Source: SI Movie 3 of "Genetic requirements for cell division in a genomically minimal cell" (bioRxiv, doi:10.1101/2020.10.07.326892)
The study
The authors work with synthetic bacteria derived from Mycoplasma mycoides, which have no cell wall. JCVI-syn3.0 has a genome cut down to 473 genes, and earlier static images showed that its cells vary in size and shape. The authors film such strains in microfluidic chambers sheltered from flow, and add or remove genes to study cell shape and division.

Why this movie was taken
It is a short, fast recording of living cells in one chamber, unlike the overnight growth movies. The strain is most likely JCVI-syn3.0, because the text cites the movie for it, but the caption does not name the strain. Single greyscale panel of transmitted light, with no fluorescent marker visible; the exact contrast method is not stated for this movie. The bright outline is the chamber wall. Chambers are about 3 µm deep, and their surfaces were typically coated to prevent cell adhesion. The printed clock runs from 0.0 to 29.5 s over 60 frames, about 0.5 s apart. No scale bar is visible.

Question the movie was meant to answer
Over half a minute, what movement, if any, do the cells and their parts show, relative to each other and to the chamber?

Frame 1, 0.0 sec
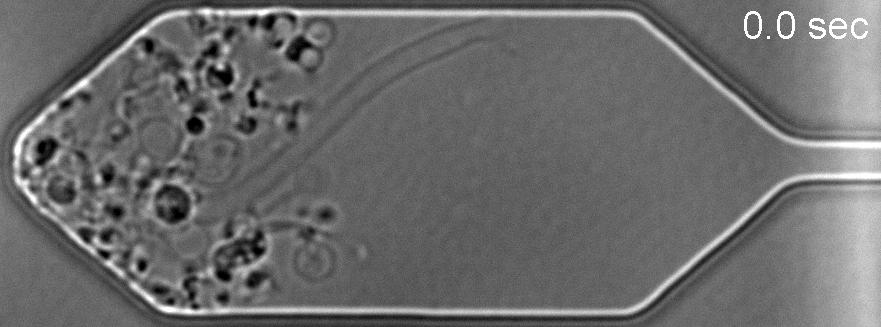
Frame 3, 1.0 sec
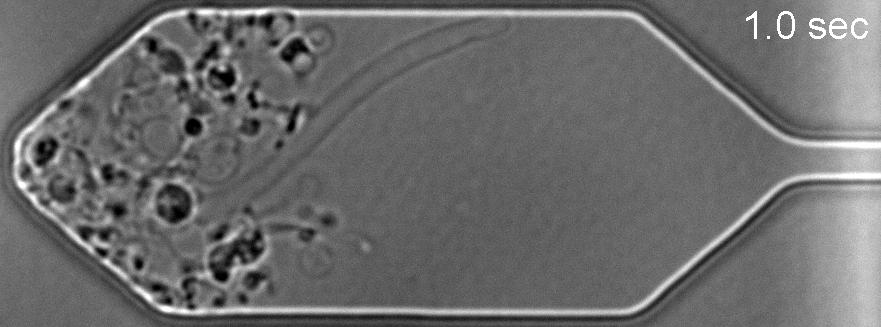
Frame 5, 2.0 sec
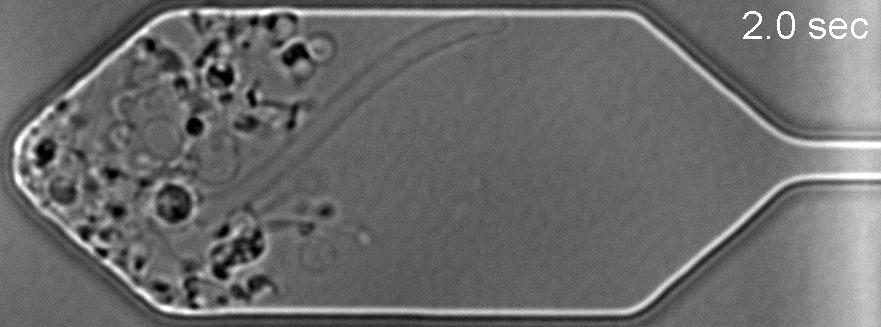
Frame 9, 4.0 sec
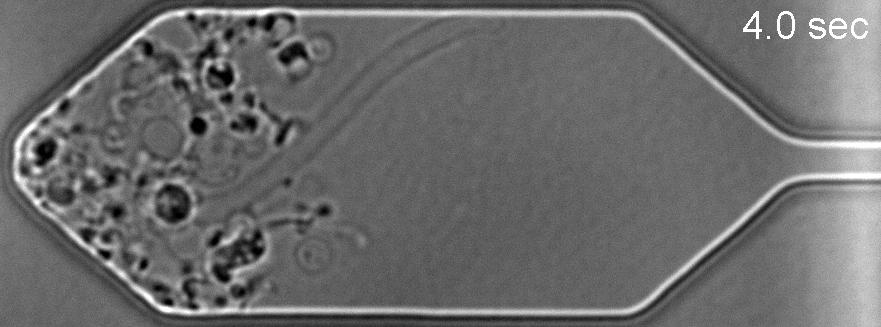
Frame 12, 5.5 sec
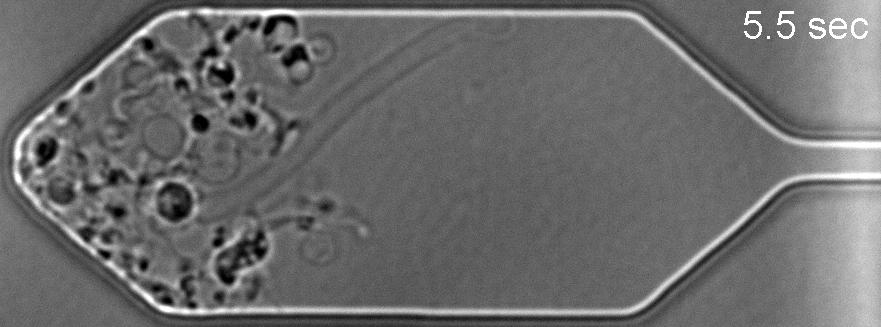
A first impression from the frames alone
Long, pale, uniform-width membrane tube with a rounded end. Seen: two parallel edges about 1.5 µm apart extend for more than 20 µm by the inferred scale, meet at a rounded end and bend together without beading. Established: a lipid tube with excess area and no internal support tends to pearl under tension or round up, and wall-less cells have no peptidoglycan to hold a cylinder. Inference: low tension, high area-to-volume ratio or membrane-bound proteins may stabilise it; confinement in the shallow chamber could also make it a flattened ribbon. Its dilute contents suggest membrane growth uncoupled from cytoplasm growth.

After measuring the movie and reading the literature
A long, pale membrane tube in minimal cells
In one film of wall-less minimal bacteria, a single pale tube about 25 µm long and 1.4 µm wide sways as one body and keeps its shaft width for 30 seconds; it may be a stretched form of the nearly empty vesicles the authors describe, but its contents were never tested.

The test that matters most could not be run: this movie has no marker for cytoplasm, DNA or membrane. What follows concerns one tube in one chamber, 1 of 6 movies.

The tube itself is real. Two parallel dark edges run about 25 µm from beside the large mottled cell towards the upper wall. In 60 of 60 frames they lie about 1.43 µm apart, with no beading in the roughly 7 µm measured closely. They sway together while the chamber stays still and meet in a rounded cap, clearest in frames 58-60. The tip is slightly swollen behind a faint waist, so uniform width applies to the shaft.

What fills it is inferred. Its centre is as bright as the medium, whereas one compact cell of similar thickness is about 90 grey levels darker; two pale vesicles are 3 to 6 levels brighter. That favours dilute contents without proving them. In Movie 4, one filament that does carry the cytoplasmic protein mCherry also looks pale with two edges, though its centre is clearly brighter than the medium. The same movie supplies one short pale tail with no mCherry signal and a background-level centre. I favour a large relative of that tail, at about 70%, over an ordinary filamentous cell at about 25%.

Mechanism is untested. Pearling needs tension, so a floppy closed vesicle with spare membrane may simply be long (established physics), but whether the near end is closed could not be resolved. Flattening by the chamber is unlikely because a 1.4 µm wide shape cannot be squeezed by a 3 µm gap. My stiffness estimate came out higher than expected for a simple fluid tube; it failed its own scaling check, so I claim nothing from it. Membrane growth outpacing cytoplasm growth cannot be seen in 30 s.

The source paper already describes low-contrast vesicles at filament ends, membrane-stained, generally without mCherry and closed to dextran, and links them to faulty control of membrane accumulation. Fig 1F shows a broader pale tongue with a rounded end. It does not describe this tube in the passages and figures checked. Wall-free L-forms tubulate when membrane synthesis is altered (PMC4244569), and simulated vesicles given lipid stretch into tubes (PMC9961397). No equally long pale tube appeared in 31 sampled frames of the other five movies, too few to call it rare.

What is left as new is the size and steadiness of a single example of a known kind.

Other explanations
1. Ordinary filamentous cell with cytoplasm, perhaps dilute: about 25%. For: RGD6 Movie 4 frame 24, 1 filament, mCherry-positive (peak 193 against about 95) yet pale with two dark edges (phase centre 118 against about 95). Against: that centre is far brighter than background, and a frame earlier it was dark (73); this tube stays near background (frame SD 0.55). Only a marker can settle it.
2. Ribbon flattened by the chamber: under 5%. A shape 1.4 µm wide cannot be pressed flat across a 3 µm gap (geometry). Local fading of the shaft fits tilting in depth (inference). A small round body overlaps the tube near frames 52-54; whether above, below or inside is unknown. No cross-section could be measured, so a free-standing strip is not excluded.
3. Two separate filaments: under 2%. Against: cap, fixed gap, r = 0.967-0.996.
4. Optical artefact: under 1%. It moves while the wall does not.
5. Refinement of the main reading: radius held by proteins or spontaneous curvature, about 8%. Untested.

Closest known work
Nearest: the source preprint 10.1101/2020.10.07.326892 (opened by keyword). Same: pale, mCherry-poor vesicles, some elongated, in these strains. Left as new: only the measured dimensions and 30 s behaviour of one tube about 25 µm by 1.4 µm.
PMC4244569 (opened by keyword): L-forms proliferate by blebbing and tubulation linked to altered membrane synthesis. Differs: growing protrusions, other bacteria.
PMC5123018 (opened by keyword): Listeria L-forms; thin lipid tubes filled with GFP link cells, and internal vesicles look similar to medium in phase contrast. Differs: tubes thin and cytoplasm-filled.
PMC9961397 (opened by keyword): simulated vesicle stretches into a tube when lipid is added to both leaflets. Differs: model only.
PMC10963365 (not opened, search opening only): wall-less vesicle-like Gram-positive cells; shapes not compared.
The peer-reviewed version of the source paper did not come up in searches and was not read.

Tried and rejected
Stiffness from swaying: apparent persistence length rose from 136 to 1058 µm as segment length went from 1.9 to 7.0 µm, so the expected cube law failed; a cruder angle measure gave about 490 µm. A fluid tube at 20 kT bending rigidity would give roughly 90 µm (my estimate). Taken at face value this goes against a simple floppy membrane tube, but short spans are noise-limited and slow modes cannot equilibrate in 30 s; no claim made.
Frame 58 gave an outlying fit (angle -0.46) and was left out of the a check stiffness analysis.
Automatic visible-length tracking: at ceiling or erratic (15.4-22.8 µm); not used.
Point labelled 'thin filament' (+14) missed its target. A check was saturated.
Join to the mottled cell: unresolved.

